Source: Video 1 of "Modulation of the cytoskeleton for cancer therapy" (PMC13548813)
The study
The author develops computer vision software that detects and tracks moving cytoskeletal features, including microtubule (MT) ends, in time-lapse microscopy, some of it in real time, and uses it to study MT regulation and drug action.

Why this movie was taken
Artificial MT organizing centers were enclosed in droplets of Xenopus egg extract to study the MT polymerase CKAP5/XMAP215. The movie appears to be a camera recording of a monitor running the tracking program: one whole droplet, part of another at the top, controls on the left, a green plot at upper right and diagnostics at lower right. The microscopy is grayscale; its fluorescent label is not stated. Green and red marks are apparently software overlays, not fluorescence, and some also fall on the printed clock. The clock starts at 03.073 (unit not shown, probably seconds). Frame interval, droplet size, CKAP5/XMAP215 level and scale are not given.

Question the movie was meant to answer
How do MTs polymerize inside a confined droplet of cytoplasm, and how fast?

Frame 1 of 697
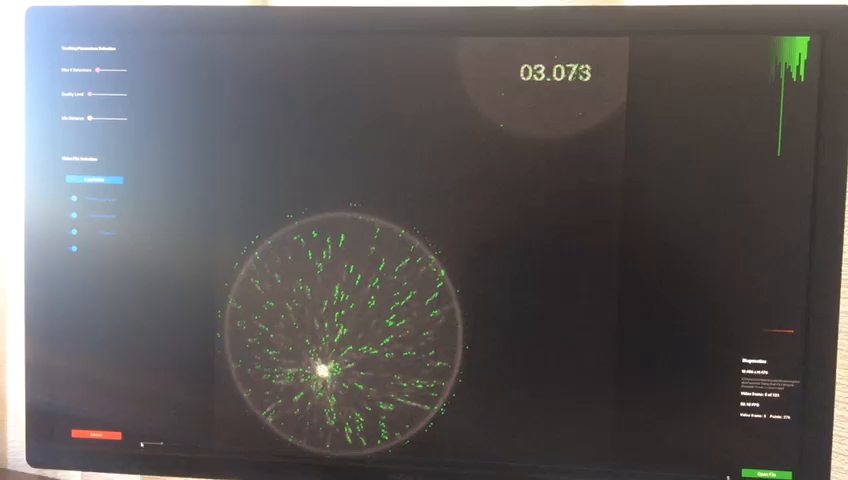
The system is a droplet of Xenopus egg extract, a cell-sized volume of cytoplasm with no nucleus or living cortex, holding an artificial organizing center that nucleates microtubules. In such asters, minus ends generally sit near the center while plus ends extend outward by adding tubulin dimers. CKAP5/XMAP215 speeds that addition: its TOG domains bind tubulin and deliver it to the growing tip. The experiment asks how fast the ends polymerize when the droplet limits both space and the supply of tubulin and regulators.

An aster has already formed: the organizing center is the brightest structure, faint fibers radiate from it, and many tracker marks form short streaks aligned with those rays all the way to the droplet edge. Microtubule ends therefore probably occupy much of the cytoplasm, including far from the center, where some could have been nucleated off other microtubules. The center lies well off the middle, so microtubules on one side have a much shorter path to the boundary; whether pushing or pulling forces placed it there is unknown.

The label is unstated, so the streaks could be growing tips (an EB-type marker) or features along the polymer. Marks outside the droplet and on the clock are false detections, and one frame gives neither direction nor speed.

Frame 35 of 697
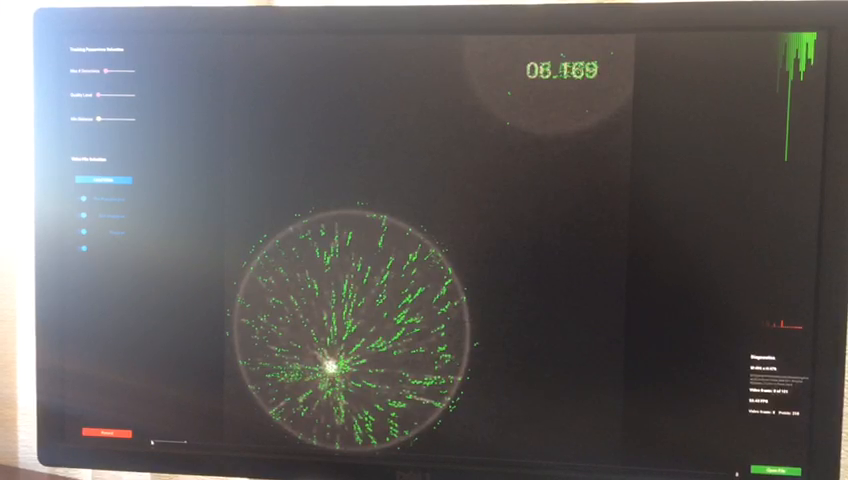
The aster's tracked features, probably growing plus ends, are moving outward along its microtubules: over about three clock units the short streaks have lengthened into trails along the radial lines, while most marks around the droplet rim remain isolated dots. That contrast argues against whole-droplet drift and fits tips adding tubulin along straight paths. Trails lengthen on all sides of the organizing center, near it and far out, so movement is not confined to a single expanding front.

From one microscope image to the next, new marks fall mainly on the outward side of the previous ones. Faint unmarked dashes also shift away from the center, by very roughly 1–2% of the droplet radius per clock unit, beside other signal that stays put. Mostly inward movement of the tracked features, as when dynein hauls cargo toward minus ends, is therefore unlikely. Outward sliding or motor transport could still mimic growth. If the clock reads seconds, extract microtubules growing around 10–30 µm per minute (30 µm per minute in one interphase extract [PMC5207775]) would advance roughly 0.5–1.5 µm here; without a scale, this movie cannot confirm that rate or CKAP5's contribution.

The organizing center keeps its off-center position relative to the droplet edge, so any pushing and pulling on it produces no visible net movement over this interval.

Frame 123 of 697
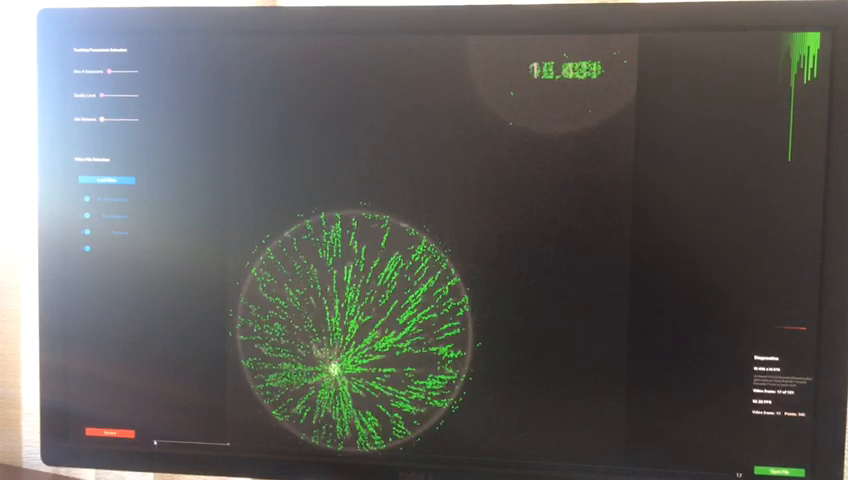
The aster stays dynamic throughout the droplet: tracked features, probably growing plus ends, keep moving outward along radial paths, and their trails lengthen progressively and join into near-continuous rays over roughly nine clock units. Because old marks persist, this denser pattern is a history of movement and does not show that microtubule number has increased.

New marks keep landing on the outward side of earlier ones, typically about 1–3% of the droplet radius ahead per image. That outward bias appears near the organizing center, midway and far out, on both its short and long sides. Many tips therefore seem to be advancing everywhere at once, with no obvious stall that would suggest exhausted tubulin, although slight slowing would be hard to see. Neighbouring trails stay largely parallel, as expected if tips follow straight, stiff microtubules. Some rays may be retraced by several tips, perhaps on bundled microtubules or on new ones branching from older ones.

Trails reach the droplet boundary without visibly crossing it. Tips there must stop, bend or undergo catastrophe (switch to shrinkage), but the trails cannot tell which. The center remains off-middle, so the aster as a whole has not visibly recentered.

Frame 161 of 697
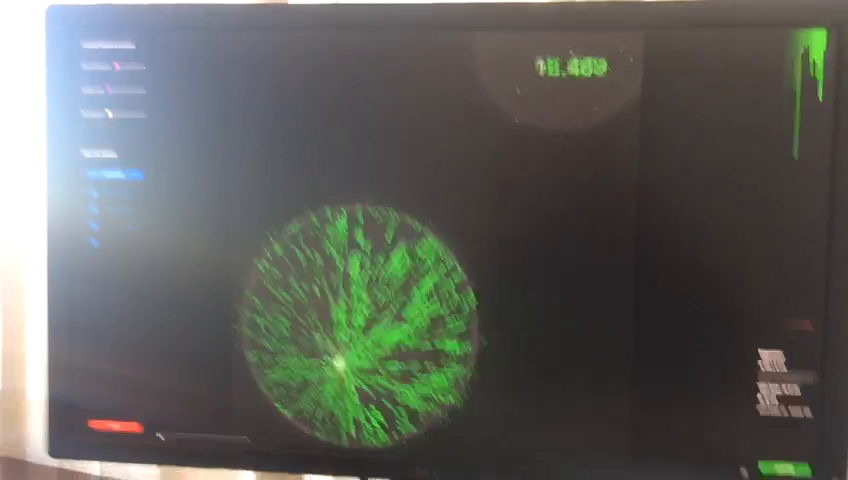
The aster shows no clear change in organization over roughly two or three clock units. Its tracked features, probably growing plus ends, still lie along the same rays, with at most slight trail extension before the last frame. There, the rays seem to thicken and merge, but camera shake smears everything on the monitor alike, so this is no burst of nucleation or bundling.

So little change is expected if the clock reads seconds: at typical extract growth rates, a tip would add only about 0.3–1.5 µm. New marks falling away from the old rays would have suggested bending, rotation or cytoplasmic flow, and none is evident, although stored marks could hide small shifts. The organizing center remains off-middle, so any forces on it produce no visible recentering. The program's plots fluctuate without a steady trend and their axes are unreadable, so they show neither acceleration nor slowing of polymerization.

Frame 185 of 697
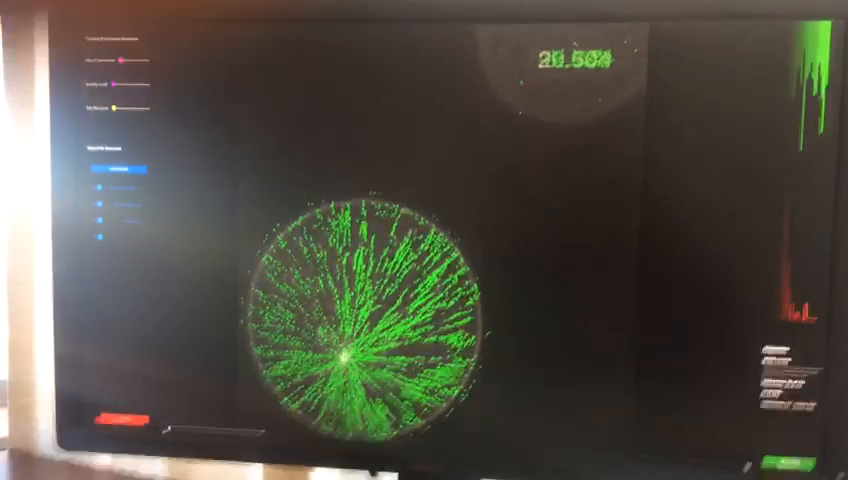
The aster keeps its organization, with slow, stepwise movement along its existing radial paths. The merged rays of the previous frame separate again into narrow, distinct trails once the image steadies, confirming that they had not bundled. Some trails are slightly longer or more continuous, so tips, if that is what is tracked, are probably still adding tubulin, without a visible burst or arrest.

The clock moves from about 18.5 to 19.5 to 20.5, suggesting only two new microscope images about one unit apart. If those units are seconds, typical extract growth would carry a tip roughly 0.2–0.5 µm per step, short enough to link successive positions on a straight microtubule, although closely spaced neighbours could still be confused.

The organizing center stays off-middle and the rays have not visibly rotated, giving no sign of aster-wide movement. The accumulated trails still cannot separate outward growth from transport, or isolate CKAP5's contribution.

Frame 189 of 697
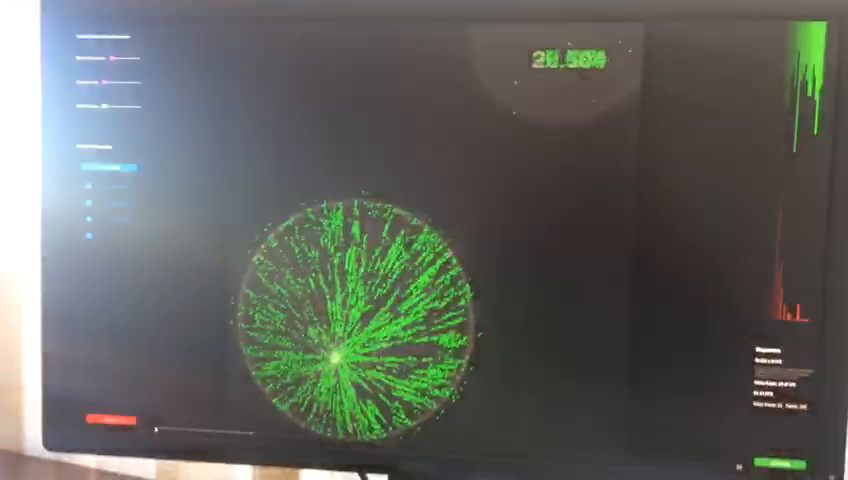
The aster shows no resolvable change, and probably no new moment of microtubule growth was sampled. The clock still appears to read about 20.5, so the monitor is most likely holding the same microscope image. The rays keep their pattern around the off-middle organizing center, and their brief thickening is camera shake, not bundling or nucleation.

This pause therefore says nothing about whether tips stalled, underwent catastrophe or ran short of tubulin; microtubules in the extract could have kept growing between exposures. It also shows that polymerization speed has to be worked out from the microscope clock, because counting these repeated video frames would make the tips look falsely slow or arrested.

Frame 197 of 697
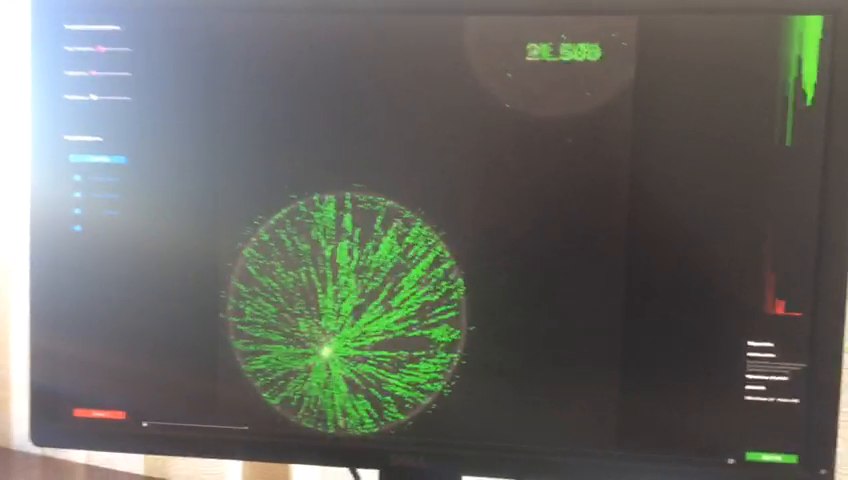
The aster has probably passed through one more sampled moment of growth without reorganizing: the clock appears to advance from about 20.5 to 21.5, and the program's plots refresh, as expected if a new microscope image was analyzed. If the unit is seconds, typical extract growth would add only about 0.2–0.5 µm to each plus end, too little to separate here from trails already drawn along the same microtubules.

Marks at the droplet rim stretch into short parallel dashes, which might suggest tips sliding along the boundary. However, false detections outside the droplet stretch the same way, so this is camera motion and says nothing about whether tips at the edge bend, slide or undergo catastrophe.

The rays keep their directions and the organizing center remains off-middle, so pushing or pulling forces produce no resolvable aster movement over this step.

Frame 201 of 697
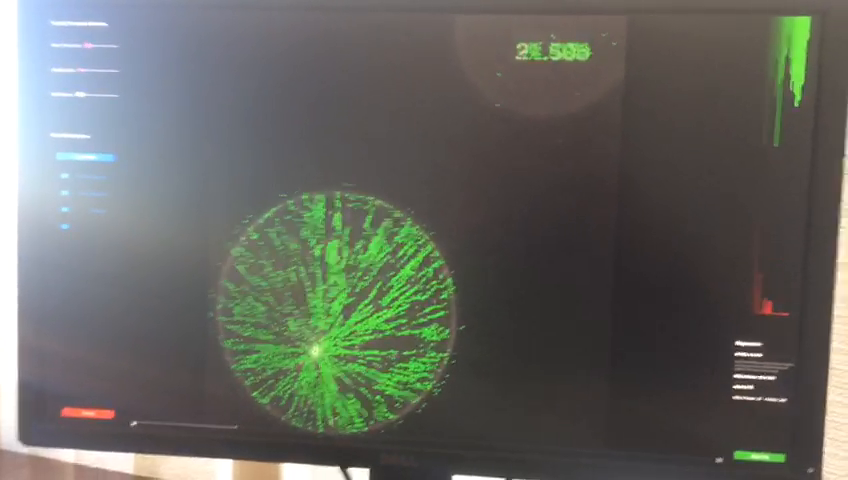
The aster shows no resolvable growth or rearrangement, probably because no new microscope image was analyzed: the clock does not visibly advance, although tracker marks obscure its second digit. Microtubule tips in the extract could have kept adding tubulin or shrinking between exposures, so the unchanged pattern is not evidence of a stall.

When the monitor image briefly sharpens, many rays resolve into chains of separate marks. This fits tips, if that is what is tracked, being detected at successive positions along straight microtubules, although several tips sharing one path could leave the same chain. The solid, merged rays that return afterward are camera blur, not bundling.

The organizing center keeps its off-middle place within the droplet while the whole display shifts, so the aster itself has not moved. Nothing here adds to the estimate of polymerization speed or CKAP5's part in it.

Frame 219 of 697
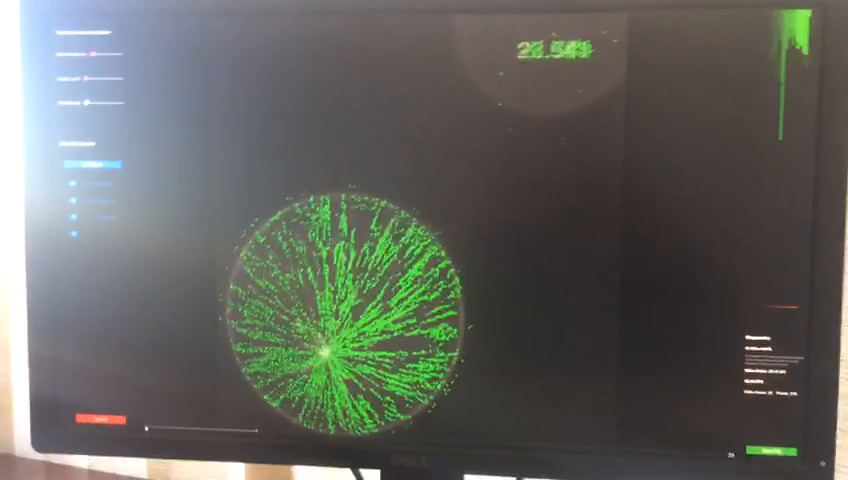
The aster probably passes through one or two more sampled moments of growth without changing its layout. The clock appears to advance from about 21.5 to 22.5 and perhaps 23.5, although tracker marks obscure its second digit. If the unit is seconds, typical extract growth would extend each plus end by only about 0.2–1 µm, and any such additions are hidden among marks already stored along the same microtubules.

The program's lower plot twice drops to a flat line and partly refills after the first drop. Tips across the droplet are unlikely to stop and restart together this abruptly while the rays stay unchanged, so this is more likely the analysis resetting for a new image than synchronized arrest or catastrophe.

The sharper final view again shows straight radial chains of separate marks around the off-middle organizing center. The chains neither bend together nor rotate, so the aster shows no resolvable swirling or recentering.

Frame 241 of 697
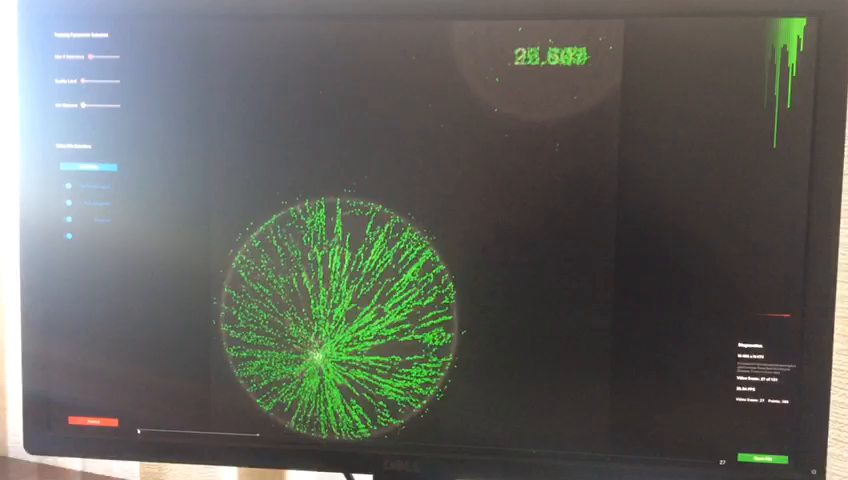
The aster has probably passed through two more sampled moments of growth without reorganizing. The partly obscured clock appears to step from about 23.5 to 24.6 to 25.6. If the unit is seconds, typical extract growth would add about 0.3–1 µm per plus end over both steps, hidden here among marks already stored along the same rays. The chains stay straight and the organizing center remains off-middle, so microtubule forces cause no resolvable bending, rotation or recentering.

The lower plot empties at each apparent clock step and then refills, which supports the earlier reading that the analysis resets for each image, rather than tips pausing together. When filled, it has a tall peak and a short tail. If it shows tip speeds or displacements, most tips would be behaving alike with a few outliers, but its unreadable axes leave that a guess. It therefore gives neither a polymerization rate nor CKAP5's contribution.

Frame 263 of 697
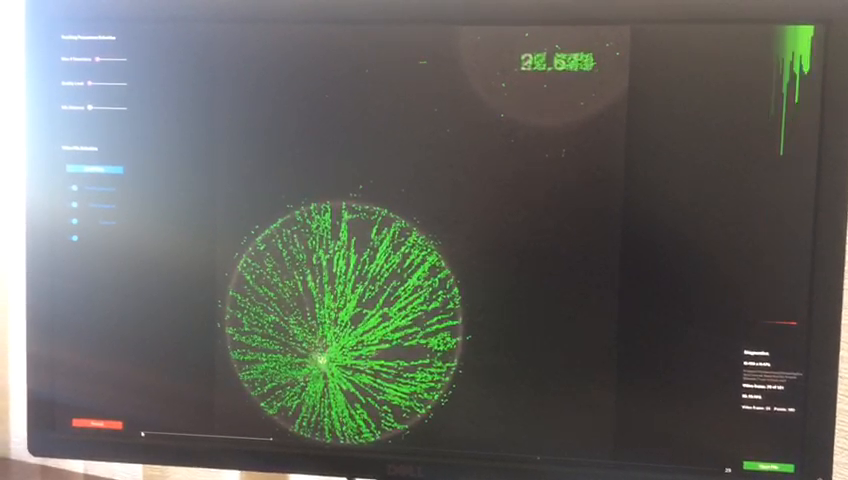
The aster has probably gone through two more sampled moments of growth with no change in layout. The program's image counter appears to go from 27 to 28 to 29, and the lower plot empties at each step, which supports reading each reset as a new microscope image about one clock unit after the last. If the unit is seconds, typical extract growth would add about 0.3–1 µm per plus end, again hidden among stored marks.

Narrow dark wedges between rays, such as those on the long side of the off-middle organizing center, stay open. Microtubules sweeping sideways or branching at wide angles would be expected to scatter marks into them, so the tracked tips probably keep reusing a stable set of nearly straight paths. Weak or undetected tips could still occupy the wedges.

The lower plot's peak grows taller for the second image while the rays do not change. This more likely reflects how many features were linked than a burst of polymerization.

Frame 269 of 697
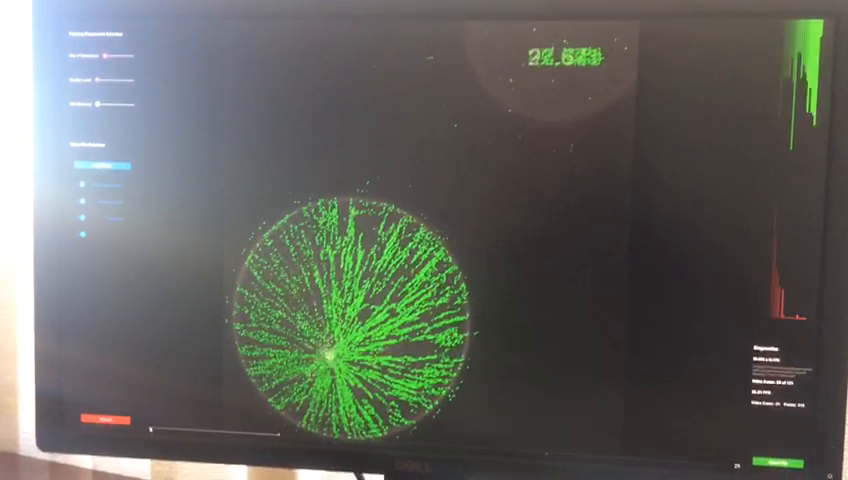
The aster shows no resolvable growth or rearrangement. Probably at most one newly sampled moment is being processed here: the lower plot is flat at first, then refills abruptly while the rays stay the same. Microtubule tips spread across the droplet are unlikely to resume growth together that suddenly, so this again looks like the analysis finishing an image rather than a change in polymerization.

The refilled plot has a steep peak, shorter bars beside it and a small isolated bar farther out. If it shows displacements or speeds increasing along the axis, many features would be moving slowly and a few fast. The slow group could mix slowly growing tips with stationary spots, and the outlier could be a mislinked neighbour or a false detection outside the droplet, so the shape cannot yet be read as CKAP5-driven growth rates.

The organizing center and droplet shift together as the camera moves, so the aster has not recentered.

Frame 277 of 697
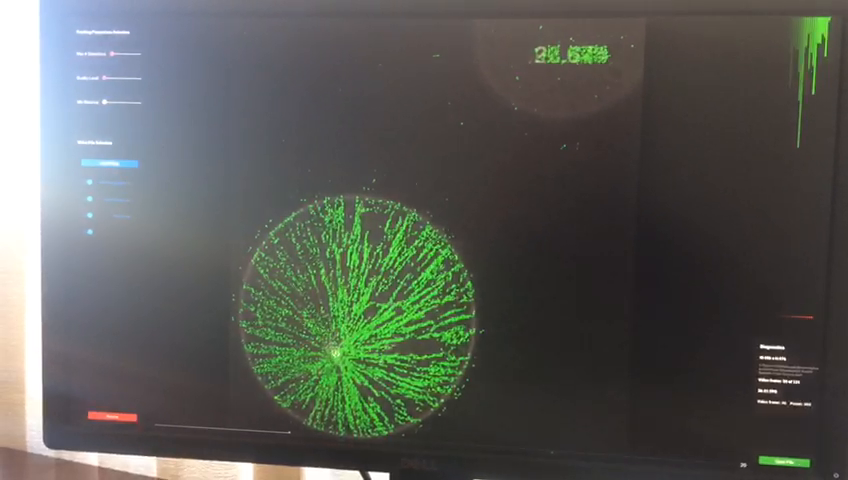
The aster has probably gone through one more sampled moment of growth without reorganizing. The program's image counter appears to step from 29 to 30 and the lower plot empties, while the rays keep their directions around the off-middle organizing center and the dark wedges stay open. The upper plot also changes shape, but its axis is unreadable and the rays do not change with it, so it is no evidence that tips changed speed or direction.

The readable clock values so far fit images about 1.02 units apart, making the sampled history roughly 25 units long. If those are seconds, typical extract growth would carry a tip only about 4–13 µm in that time. If the droplet is several times wider, as extract droplets often are, each near-continuous ray probably combines several tips that started at different distances from the center, consistent with the trails seen early both near it and far out. Without a scale, this remains a guess.

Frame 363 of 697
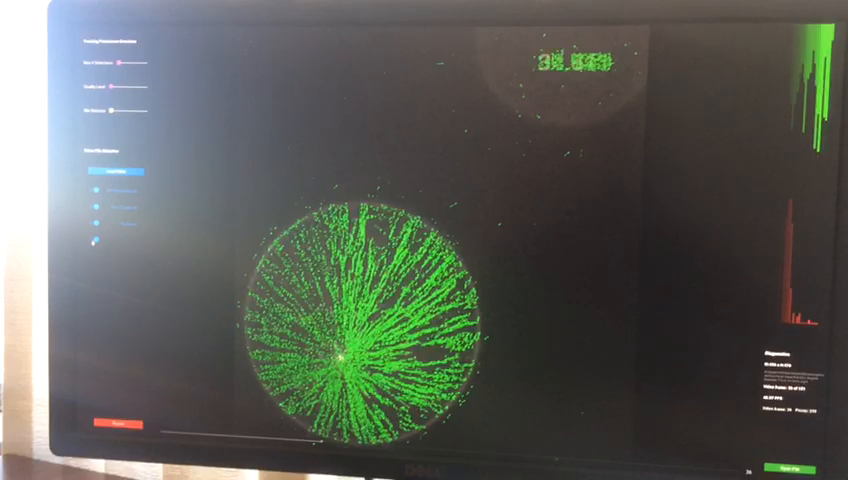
The aster keeps growing, or at least stays dynamic, without reorganizing across about six more sampled moments: the image counter appears to go from 30 to 36, and the clock from about 28.7 to 34.8. If those units are seconds, typical extract growth would carry each plus end about 1–3 µm, but new positions still fall mostly along rays already drawn. The major dark wedges on the long side of the organizing center stay open, so the tips probably keep following much the same straight microtubules.

The organizing center stays off-middle. Its visible part may sit a few hundredths of a droplet radius nearer the middle than at the start, but marks now cover much of it, so slow recentering cannot be told from masking. Forces on the aster have produced no large movement in roughly 31 units.

The upper plot changes from one dominant bar to several of similar length, while the lower plot keeps a tall peak and short tail whenever filled. The tracked population may have become more varied in some property, but accumulating links or false detections could do the same, so this is no evidence of altered CKAP5 activity.

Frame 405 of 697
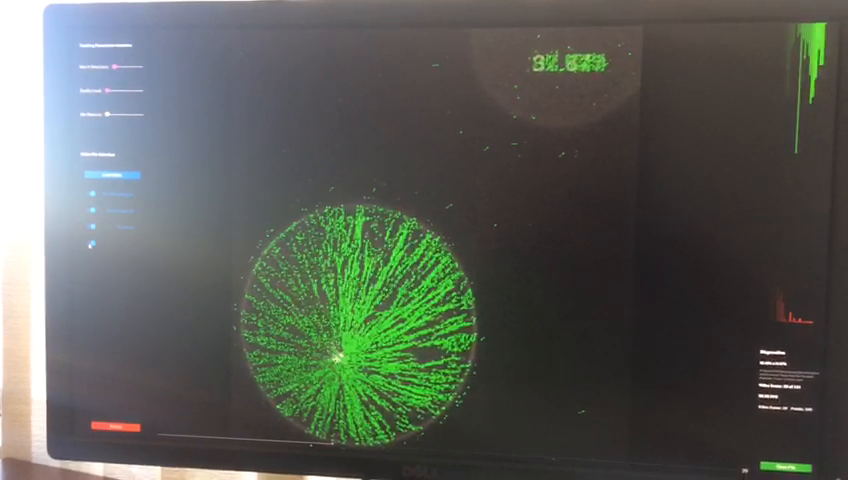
The aster has probably passed through about three more sampled moments of growth without reorganizing: the image counter appears to go from 36 to 39. If the clock reads seconds, typical extract growth would carry each plus end about 0.5–1.5 µm, but any new positions lie among marks stored along the same straight rays. The major wedges stay open and the organizing center remains off-middle.

The upper plot switches between one dominant bar and several longer bars within these few images, while the rays do not change. My earlier suggestion that the tracked population might have become more varied is therefore weakened: the shape probably depends on how far each image has been analyzed.

The rays remain uneven, more continuous on one side of the organizing center and more dotted on the opposite side. Microtubule tips on the dotted side may be fewer, dimmer or out of focus; the trails alone do not show slower polymerization there.

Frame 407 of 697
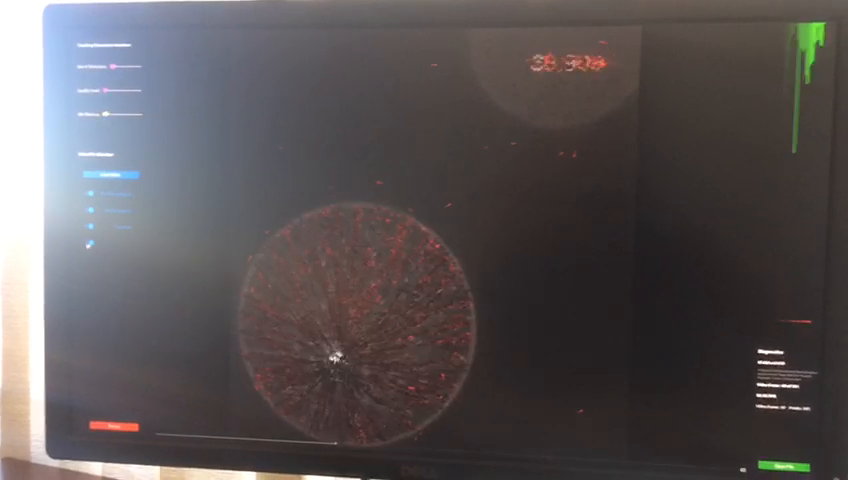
The aster shows no change of its own here. The program abruptly redraws its stored marks, probably on a command, because the pointer has been resting on the lowest control; the image counter reaches 40 and the clock about 38.9. Microtubules have neither depolymerized nor moved together: the darker and brighter marks lie on the trails already drawn, including detections outside the droplet.

The dark radial streaks therefore repeat the tracked history and do not independently show fibers. They still fan out from the off-middle organizing center to the rim. A major wedge on its long side remains nearly free of marks, but missed or out-of-focus tips could explain that gap as well as a local shortage of microtubules. The center now looks like an irregular bright cluster, probably because marks cover parts of its once solid disc; it need not have broken up.

The redrawn marks vary in brightness, with many of the brightest toward the rim and on the long side and the darkest around the center. If brightness codes a tip property such as speed, tips would differ across the aster, but mislinked detections outside the droplet are bright too, and no legend is readable. Growth speed remains unresolved.

